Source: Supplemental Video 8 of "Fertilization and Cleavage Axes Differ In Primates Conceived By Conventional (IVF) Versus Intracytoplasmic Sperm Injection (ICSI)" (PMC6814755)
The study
The authors film macaque and baboon eggs after IVF, sperm injection (ICSI) or artificial activation, and examine pronuclear position, the mitotic spindle and the first cleavage plane.

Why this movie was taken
To study eggs with only one parental genome. Split screen, rhesus. Left: parthenogenote, activated chemically with ionomycin/6-DMAP, no sperm, with two haploid female pronuclei, starting in late interphase. Right: androgenote, an "enucleated" oocyte with sperm contribution only; a somatic cell failed to fuse with it and is labelled "non-fused fibroblast cell". Hoffman modulation contrast (transmitted light, x20), no fluorescence. Coloured arrows are added annotations: pink FPn, female pronucleus; blue MPn, male pronucleus; white, other structures, such as the 1st polar body and the sperm axoneme. The file has 8 frames, apparently selected from longer recordings; no clock or scale bar is visible in the frames checked, and the interval between frames is not known.

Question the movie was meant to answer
Where do the pronuclei lie in eggs with only maternal or only paternal chromosomes, and where and how does any cleavage furrow form?

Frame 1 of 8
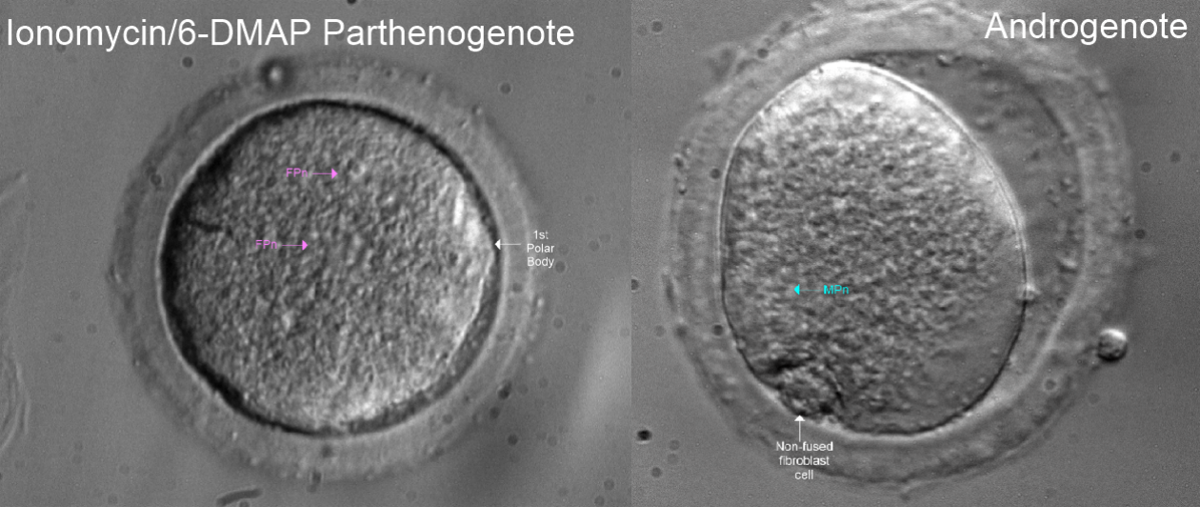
Both eggs are in interphase with the cortex uncleaved, and each carries only one parent's genome. In normal primate fertilization, the sperm brings chromosomes and a centriole. The centriole organizes a microtubule aster that helps bring the pronuclei together, and the later mitotic spindle sets the cleavage plane. In this study's sperm-injected eggs, the female pronucleus travels to a male pronucleus lying near the cortex, so the meeting place need not be central. This experiment separates those contributions. In the parthenogenote, ionomycin raises calcium to mimic the sperm signal, and 6-DMAP inhibits the kinases that hold meiosis. It typically blocks second polar body extrusion (PMC8303139), which would explain two haploid female pronuclei without a sperm centriole. The androgenote lacks the maternal chromosomes but should have a sperm-derived centrosome.

The parthenogenote is round and nearly fills its zona, with the first polar body flattened at its edge. One marked female pronucleus lies near the centre and the other about halfway to the cortex, so they are close but apparently not apposed; their outlines barely stand out from the granular cytoplasm. In the androgenote, the marked male pronucleus is off-centre, on the side nearer the unfused fibroblast. Its organelles leave clear cortical zones, and the egg is ovoid beside a wide perivitelline space, perhaps partly from enucleation. Neither egg has a furrow, so whether these positions predict cleavage remains open.

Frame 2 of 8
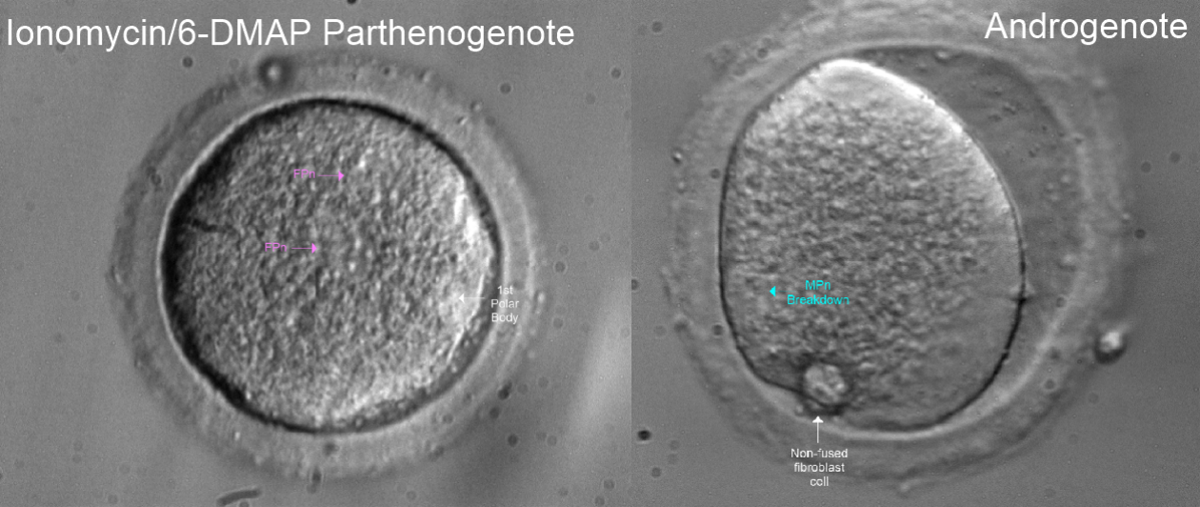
The androgenote is entering mitosis with its paternal chromosomes still off-centre. The authors mark male pronuclear breakdown on the same side of the egg as before, slightly nearer the cortex. The envelope's loss is hard to see directly in the granular cytoplasm, so the staging rests on their label. In mitotic entry generally, CDK1-cyclin B drives disassembly of lamina and pores, giving microtubules access to the chromosomes. A spindle would probably assemble near this eccentric site, perhaps from the sperm-derived centrosome, but none is visible. The egg stays ovoid, with clear cortical zones and no furrow. The fibroblast now stands out as a round, separate cell in a notch of the egg surface, consistent with failed fusion; a focus change may add to its sharpness.

The parthenogenote seems still in interphase: both female pronuclei remain marked in nearly the same places, still apart. The two recordings need not be synchronized, so this does not show that the androgenote cycles faster.

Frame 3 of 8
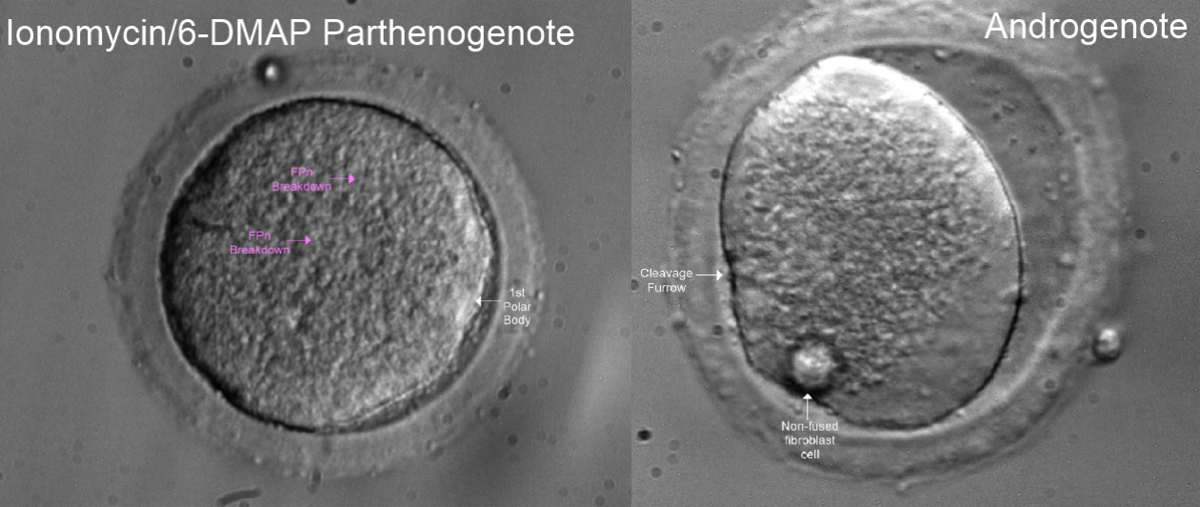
The androgenote has passed from pronuclear breakdown to the start of cytokinesis, and its cortex begins to ingress beside the off-centre site where the paternal chromosomes were released. A shallow, darkened indentation marks the authors' furrow, with a faint dark line running a short way inward; the opposite cortex shows no matching ingression, so the furrow looks one-sided so far. In animal cells generally, the anaphase spindle activates RhoA at the nearby cortex, where actin and myosin II then contract. An eccentric spindle would probably reach the near cortex first, but neither spindle nor chromosome separation is visible here.

The parthenogenote has now entered mitosis. Both female pronuclei are labelled as breaking down, still apart and near their earlier positions, consistent with one cytoplasmic CDK1 signal acting on both. Without a sperm centriole, microtubules are probably organized by maternal material and around the chromosomes themselves, as much of the spindle is even in bovine zygotes that do have centrosomes (PMC8563290). Whether the two sets share one spindle or start with two cannot be told. Its cortex remains round and unfurrowed; the dark crease at its edge was already present before breakdown.

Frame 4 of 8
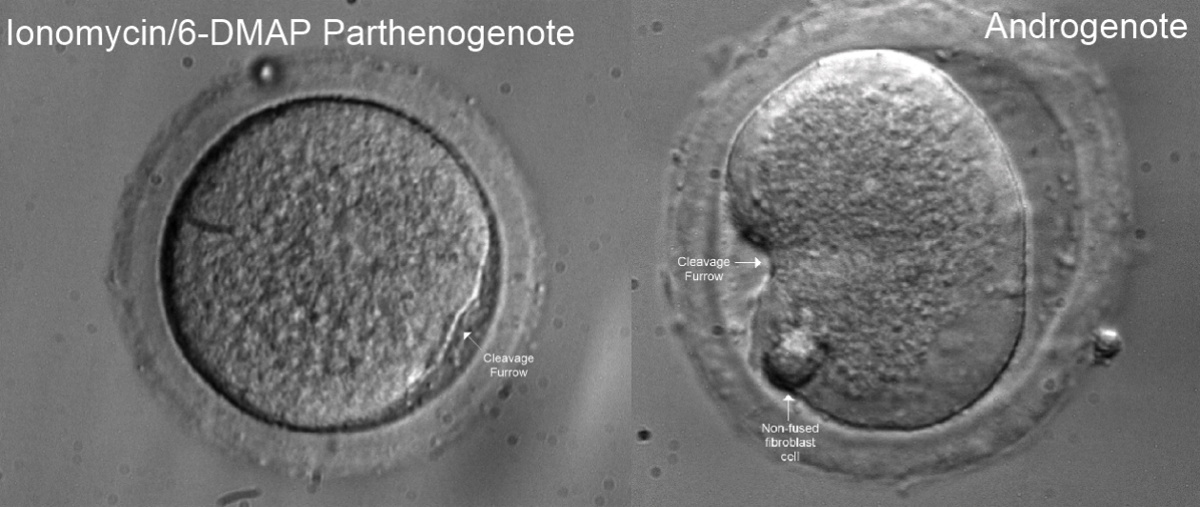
The androgenote's furrow is now actively ingressing, and still from one side. The shallow dent beside the former pronuclear site has become a clear notch with rounded shoulders, while the opposite cortex stays smooth. This fits an eccentric spindle signalling mainly to the nearest cortex, where actomyosin probably draws the membrane inward. The egg's pointed end has also rounded, as if cortical tension were redistributing. The fibroblast remains separate beside the notch, so its contact could also bias the shape locally.

The parthenogenote has moved from pronuclear breakdown to the first sign of cytokinesis, so a cortical furrow can start without a sperm centriole. Its cortex has flattened further from the zona at the authors' furrow label, close to where the first polar body was last marked, with no ingression opposite. This site is more than half an egg diameter from either marked breakdown position, so the chromosomes may have moved or the spindle's signal may have reached farther. The polar body itself is no longer labelled; if its flattened edge still lies here, the furrow's exact outline is uncertain.

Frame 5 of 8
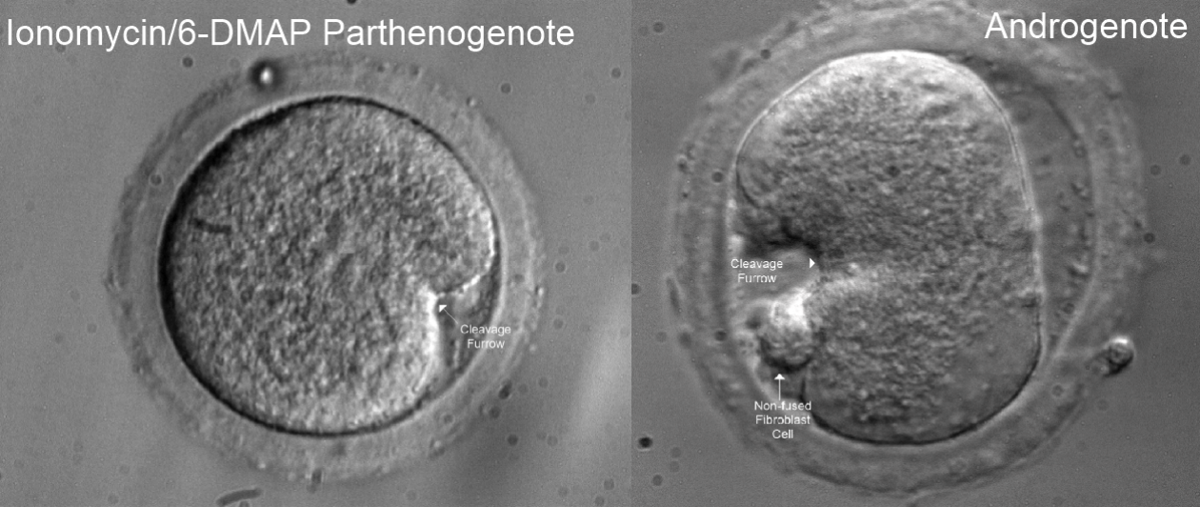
Both eggs are now cutting inward from a single side, so one-sided cleavage occurs with either parental genome alone. The same study's sperm-injected eggs also begin cleavage from one side, so this is not peculiar to eggs with one genome. In the parthenogenote, the flattened cortex near the last marked position of the first polar body has sharpened into a notch reaching roughly a fifth of the way across, while the rest of the surface stays round. That inward advance shows the flattening was an early furrow and not just the polar body's edge. A local arc of actomyosin is probably contracting there, without any sperm centriole.

In the androgenote, the furrow tip has pushed deeper between two rounded lobes, with a dark, possibly folded membrane on one lip and the fibroblast beside the other. The far cortex still shows no indentation. In eggs of some other animals, such as cnidarians, an eccentric spindle drives a similar unilateral furrow. A central spindle does not exclude one: in C. elegans zygotes a complete ring ingresses faster on one side, through anillin (PMC12013513). No spindle is visible to decide between these, and neither egg has separated into two cells.

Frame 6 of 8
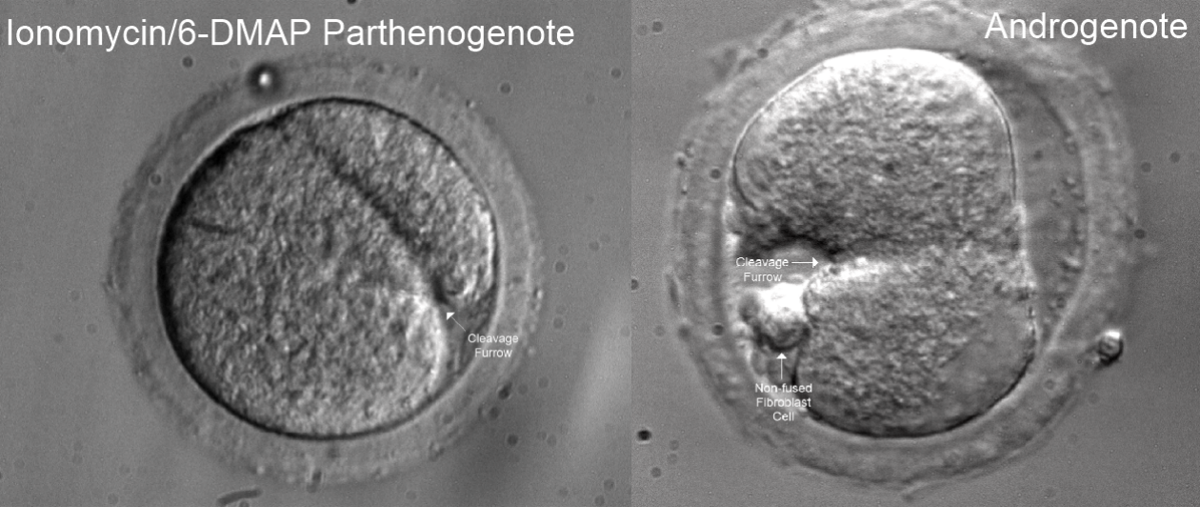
The parthenogenote's division plane now spans nearly the whole egg, so a furrow that began on one side can be followed by an almost complete partition without a sperm centriole. A dark boundary runs from the notch almost to the far cortex, which has no clear furrow of its own, and sets off a smaller daughter territory from a larger one. The open notch has not deepened; its lips have come together, and the boundary continues inward from them. Membrane delivery probably supports this growth, as in other large eggs, but complete separation is not shown. The boundary could also be the furrow crossing the egg's upper or lower surface. The cut looks unequal, which would suggest an off-centre spindle, but a tilted plane seen in projection could look the same.

The androgenote's furrow tip has advanced less, but a shading boundary now continues from it across the egg, and the far cortex, smooth until now, has a slight kink where the two lobes meet. The far side may be starting to contract, or the advancing furrow may be deforming it; its cleavage thus began one-sided but may not finish that way. The fibroblast remains separate at the furrow mouth.

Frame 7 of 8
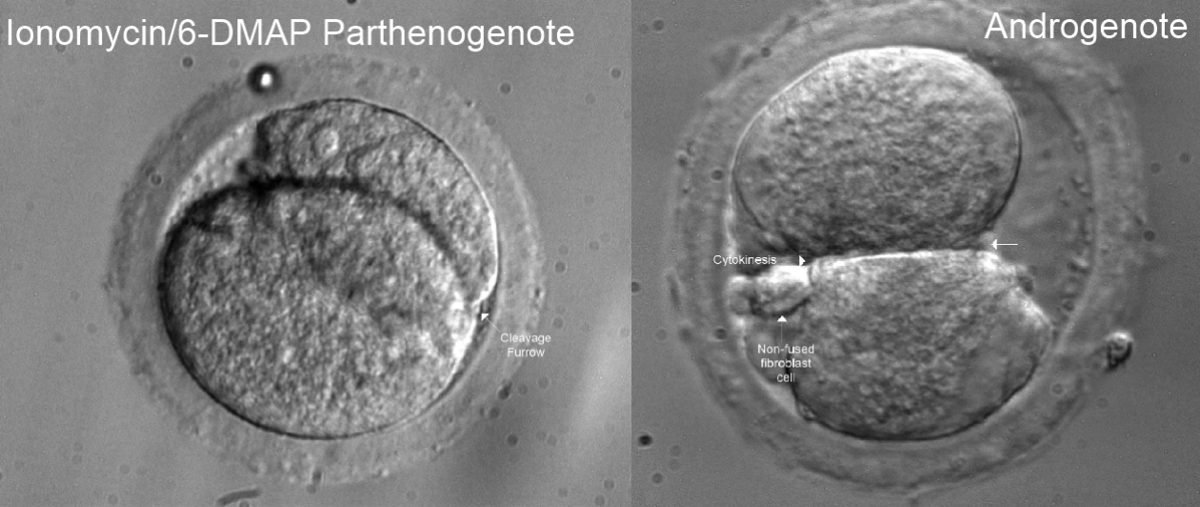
Both eggs now look divided into two cells, so either parental genome alone can support a cleavage that crosses the whole egg. In the parthenogenote, the boundary has reached the far cortex, where a gap has opened beneath the zona at the smaller daughter's ragged edge. The formerly straight plane now bows toward that daughter as the larger one rounds up, probably because cortical tension is returning. The smaller daughter contains a round, clear-centred body and curved folds; these could be a reforming nucleus, a vacuole or membrane from irregular cleavage, and the contrast cannot distinguish them.

In the androgenote, the authors now mark cytokinesis. The far-side kink has become a clear notch, and a continuous boundary separates two similar-sized daughters. Its furrow thus began one-sided but finished with indentation from both sides, and an off-centre pronucleus did not force a markedly unequal cut. The fibroblast remains outside, wedged at the original furrow mouth. Thin cytoplasmic bridges could persist in either egg.

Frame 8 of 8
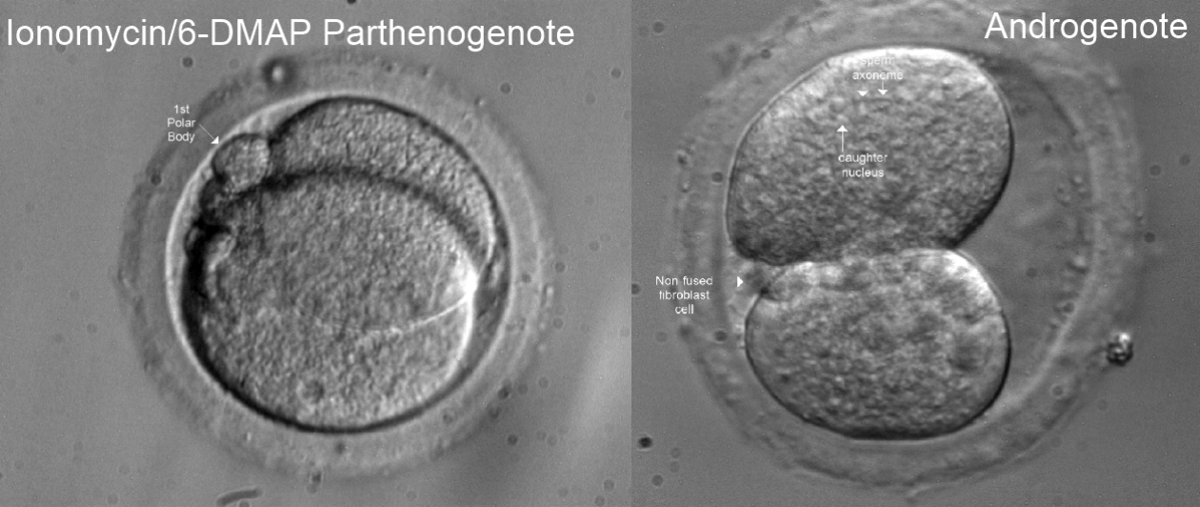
The androgenote has returned to interphase as two cells. The authors mark a daughter nucleus in one blastomere, well away from the cleavage plane, although its outline barely shows in the granular cytoplasm. Beside it they mark the sperm axoneme, a thin straight line, so this tail remnant has survived mitosis and gone to one daughter. It supports sperm entry, and a centriole may still be attached, but none is resolved. Both blastomeres have become smooth and rounded, with deeper clefts at the ends of their contact, probably because cortical tension has recovered after cytokinesis. The fibroblast remains outside, at the original furrow mouth.

The parthenogenote still shows a smooth crescent capping what looks like a much larger cell. The labelled first polar body is now a round body at the opposite end of the division plane from the original furrow mouth, in the cleft where the far cortex had opened. The round body I considered a possible nucleus may therefore have been this polar body overlying the smaller daughter. Dark, blebbed cortex or fragments lie beside it. A new curved line leaves the original furrow mouth and crosses the larger cell. It is probably the other rim of a tilted contact, since overlapping blastomeres in the same study's sperm-injected eggs show paired outlines like this; a fold or another furrow is possible. If so, the daughters overlap in this view and are less unequal than they look. No daughter nucleus is marked, so nuclear reformation here remains unproven.

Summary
Times are frame numbers only, since the interval is unknown. Cleavage normally combines chromosomes from both parents with a centriole brought by the sperm, and here each egg works with one parental contribution. In frame 1 both eggs are in interphase: the parthenogenote has two separate female pronuclei, and the androgenote has one eccentric male pronucleus. CDK1 probably drives the pronuclear breakdown marked in frame 2 (androgenote) and frame 3 (parthenogenote). The androgenote furrows from frame 3, deepens from one side by frame 5, kinks at the far cortex in frame 6 and is marked in cytokinesis in frame 7. The parthenogenote furrows from frame 4, notches in frame 5, by frame 6 a boundary nearly crosses it, and in frame 7 this reaches the far cortex. In frame 8 the androgenote has two similar-sized, rounded blastomeres, one with a marked nucleus and axoneme. The parthenogenote looks unequally divided, but a second curved outline suggests its daughters overlap in this view.

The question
The movie answers this partly. The male pronucleus is clearly eccentric (frames 1–2). One female pronucleus lies near the centre and the other about halfway to the cortex, without apparent apposition before breakdown (frames 1–3). Both furrows begin on one side: the androgenote's beside its former pronucleus (frames 3–5), the parthenogenote's close to where the first polar body was last marked and away from its breakdown sites (frames 4–6). The androgenote's far cortex later indents too (frames 6–7). The study's sperm-injected eggs also start cleavage on one side, so neither a missing genome nor a missing centriole is needed to explain it. Eccentric spindles are a plausible cause, but none is visible, and C. elegans rings can close unevenly around a central spindle (PMC12013513). One egg of each type, unknown timing, a possibly disturbed cortex and an adjacent fibroblast prevent a general rule.

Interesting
First, the parthenogenote's boundary in frame 6 passes within a few percent of an egg diameter of where its outer pronucleus broke down in frame 3, and about a fifth of a diameter from the inner site. The spindle may have assembled around the outer set, or both sets may have moved. Bovine zygotes can build a spindle around each set (PMC8563290). Confidence is low, as the plane may be tilted. Imaging labelled chromatin and microtubules would show whether the two sets share a spindle.

Second, the androgenote's fibroblast starts about a third of an egg length from the furrow site (frame 3), lies beside one lip in frame 5 and sits at the mouth from frame 7. Cortical flow toward the furrow could carry it, or the lobes may simply have rounded around it. The displacement is fairly certain, the cause is not. Tracking surface beads with labelled myosin, with and without an attached cell, would separate these.

Third, the parthenogenote's polar body, marked near the future furrow site in frames 1–3, is marked in frame 8 at the opposite end of the division plane, about 150 degrees around the egg, while a particle on the zona shifts by only a few degrees. A crease at the egg's edge also holds its place through frame 7, which argues against whole-egg rotation before then if it belongs to the egg. The polar body may have slid, perhaps out of the focal plane, and lodged in the cleft; in the study's cynomolgus egg polar bodies also move into the furrow. The shift is fairly certain if the labels are right. Three-dimensional imaging with cortical marks would distinguish these and test polar bodies as axis landmarks.

